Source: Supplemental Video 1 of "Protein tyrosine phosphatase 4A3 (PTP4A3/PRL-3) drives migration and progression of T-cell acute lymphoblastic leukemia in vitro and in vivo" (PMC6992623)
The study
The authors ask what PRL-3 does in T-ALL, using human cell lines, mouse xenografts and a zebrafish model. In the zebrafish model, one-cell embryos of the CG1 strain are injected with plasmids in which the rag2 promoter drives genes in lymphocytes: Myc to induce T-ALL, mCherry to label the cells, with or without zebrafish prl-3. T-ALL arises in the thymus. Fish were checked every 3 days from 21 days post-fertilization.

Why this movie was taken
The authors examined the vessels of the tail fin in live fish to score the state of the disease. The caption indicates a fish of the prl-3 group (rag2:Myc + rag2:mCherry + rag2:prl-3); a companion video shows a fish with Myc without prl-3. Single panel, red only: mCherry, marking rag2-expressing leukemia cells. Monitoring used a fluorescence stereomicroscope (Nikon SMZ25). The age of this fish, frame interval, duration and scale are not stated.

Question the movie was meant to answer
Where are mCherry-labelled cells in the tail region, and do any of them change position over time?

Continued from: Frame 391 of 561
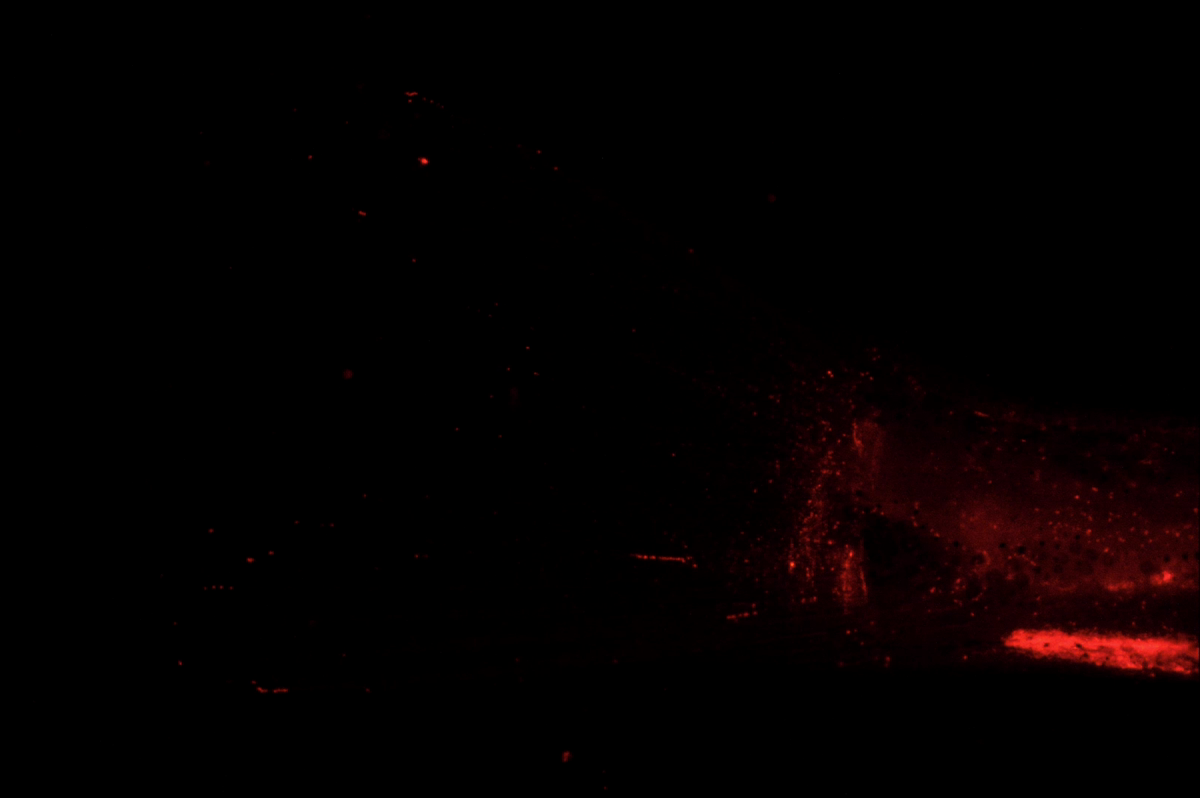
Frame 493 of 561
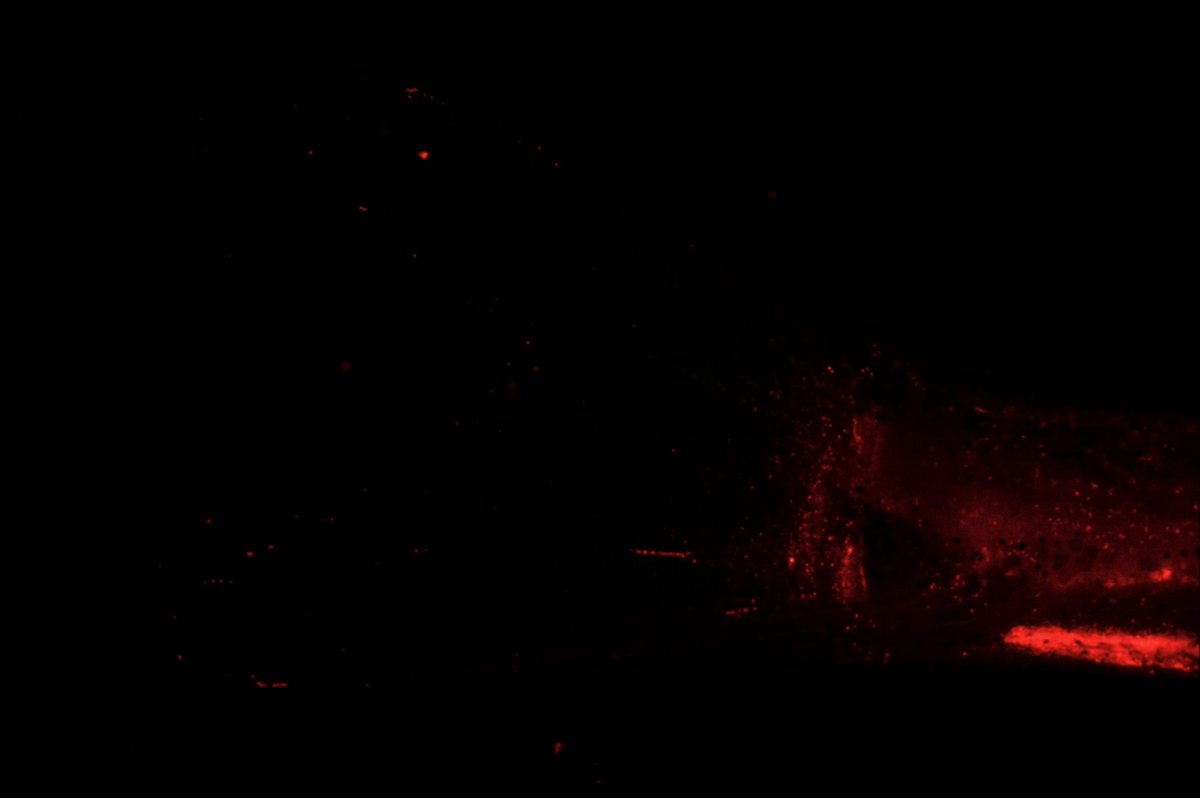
Leukemia cells leave this region bodyward while new ones probably arrive by a second vessel. The clump in the streak above the ventral band does not shrink in place: it moves toward the body, passes the brightest patch, which stays put, and has reached the bodyward end of the visible streak by about frame 471. The thin line left toward the fin is the vein with fewer cells in it.

About frame 461 a short file of mCherry-positive spots appears on a line just dorsal to the oblique edge, and over the next two pictures spots there shift toward the fin, opposite to the drainage. This is probably an artery running beside the vein, though only a few pictures support it. At about the same time the oblique vessel carries fewer spots, and a cell in the return limb of the ventral hairpin climbs less than one cell width per picture, so flow through that limb has become slow.

The lodged population persists: the fin-base crowd, beaded ray lines and scattered stalk cells keep their spacing through the rocking, with only a slight shared dorsal shift, and the ventral band is stable. The spot beyond the fin edge drifts further than the tissue and is still probably debris.

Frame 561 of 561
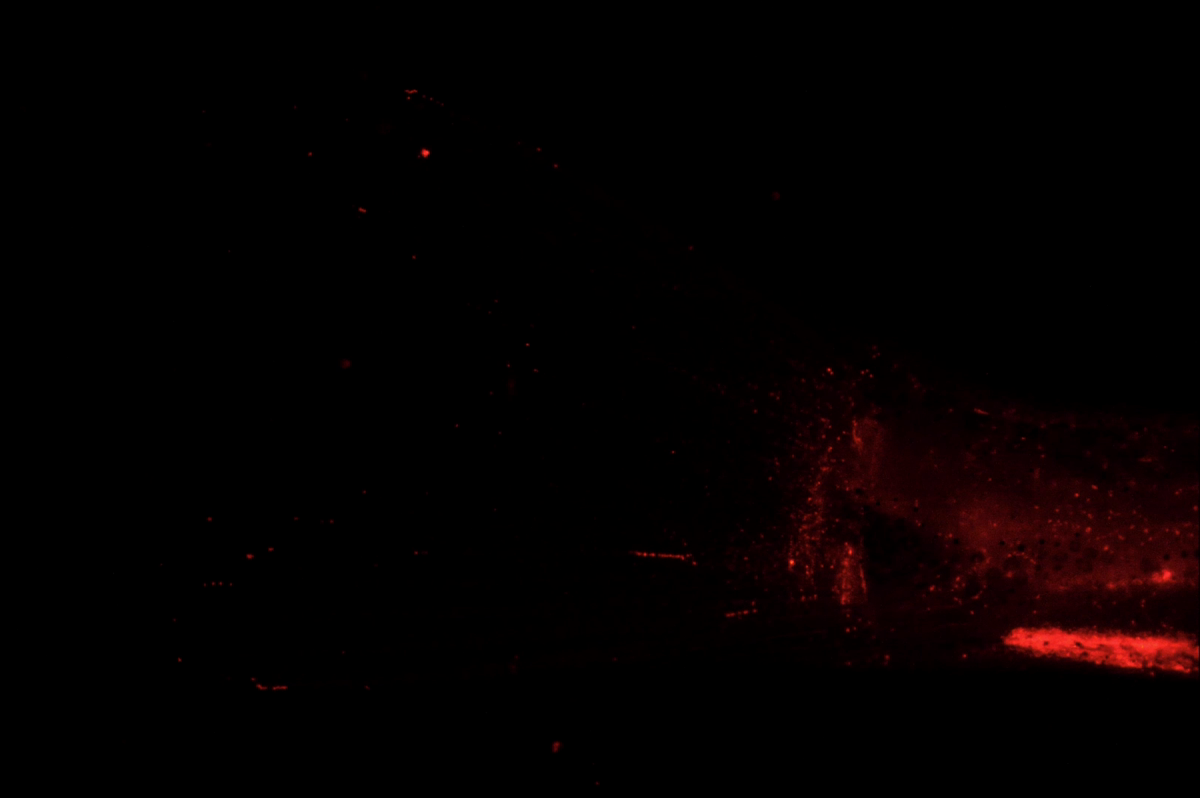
Blood-borne leukemia cells slow down at the fin base, and one cluster arrests. A bright mCherry-positive cluster moves ventrally down the fin-base arch (frames 501–521) and stops at its ventral end, where it stays to the last picture. Cells in the hairpin below it barely advance. The oblique edge still drains bodyward, but by only about two cell widths per picture, roughly 60% of the earlier rate, and the streak above the ventral band slows slightly. A short file at the fin-ward end of the oblique edge around frames 521–541 does not vanish but moves on toward the body.

The arrested cluster may be blocking a narrow branch, which would fit the slower flow; a weakening circulation in the anaesthetised fish, or a shorter interval between pictures, could also contribute to the slowing. The arrest is nonetheless a plausible way for circulating cells to join the lodged population.

The fin-base crowd, ray lines, scattered stalk cells, brightest streak patch and ventral band persist through the slight ventral sway, so lodged cells dominate this tail to the end. This movie alone cannot attribute that spread to prl-3.

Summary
In this model, rag2-driven Myc starts T-ALL in the thymus, and mCherry lets its spread be followed. In this tail most labelled cells are lodged, but others circulate. From frame 1, cells crowd the fin base, scatter through the stalk and form beaded lines along some rays. They keep their arrangement while the tail rocks almost alternately from picture to picture, quietens around frames 240–330, then rocks about a more ventral position until about 440.

The movie holds each picture for about ten frames, so it contains 57 distinct pictures. Stillness within a hold, such as frames 1–5 or 11–17, says nothing about lodging; persistence across pictures does.

Moving cells trace a branching vessel network. They climb an arch at the fin base, pass along the oblique stalk–fin edge and enter the streak above the ventral band, probably the caudal vein, toward the body. One file can be followed down, around and back up a ventral hairpin (frames 181–281). Near the end drainage slows, and a cluster moving down the arch stops at its ventral end (frames 521–561).

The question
Yes. Cells are dense at the fin base, scattered in the stalk and sparse in the fin; nearly all those off the vessel path, within the stalk and fin base, persist in every picture with steady brightness. Labelled cells do change position: bodyward by three to four cell widths per picture on the oblique edge and about two in the streak. Rocking and focus cannot explain this, because neighbours hold still. Direction is readable; true speed is not, since the interval and scale are unstated. In the Myc-only companion, whose file is labelled non-circulating, no spot changes place in the first 29 pictures, although its bright, dense labelling could hide a few cells. One fish of each kind cannot establish an effect of prl-3.

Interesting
1. The ventral band is uniform, blunt-ended and persistent. It may be muscle misexpressing the rag2 transgenes or dense infiltrate; I moderately favour muscle, since rag2-driven transgenes also act in zebrafish muscle tumours [PMC6128690]. Myosin and T-cell stains would decide. If it is muscle, total tail fluorescence would overstate tumour burden.

2. The arrested cluster suggests circulating cells can lodge at narrow branches. The fin-base crowd might have formed this way, might have left the blood, or might include resident T cells, which a preprint reports are dense in zebrafish fins [PMC13405546]. Labelled endothelium and a T-ALL-specific marker would separate these.

3. The brightest dorsal spot, at least two fainter fin spots and one beyond the fin edge drift slowly against the tissue throughout, all dorsally and most toward the fin tip. This fits water-borne particles, fairly confidently. They could include shed leukemia cells; washing the fish and staining collected particles for nuclei would test that.

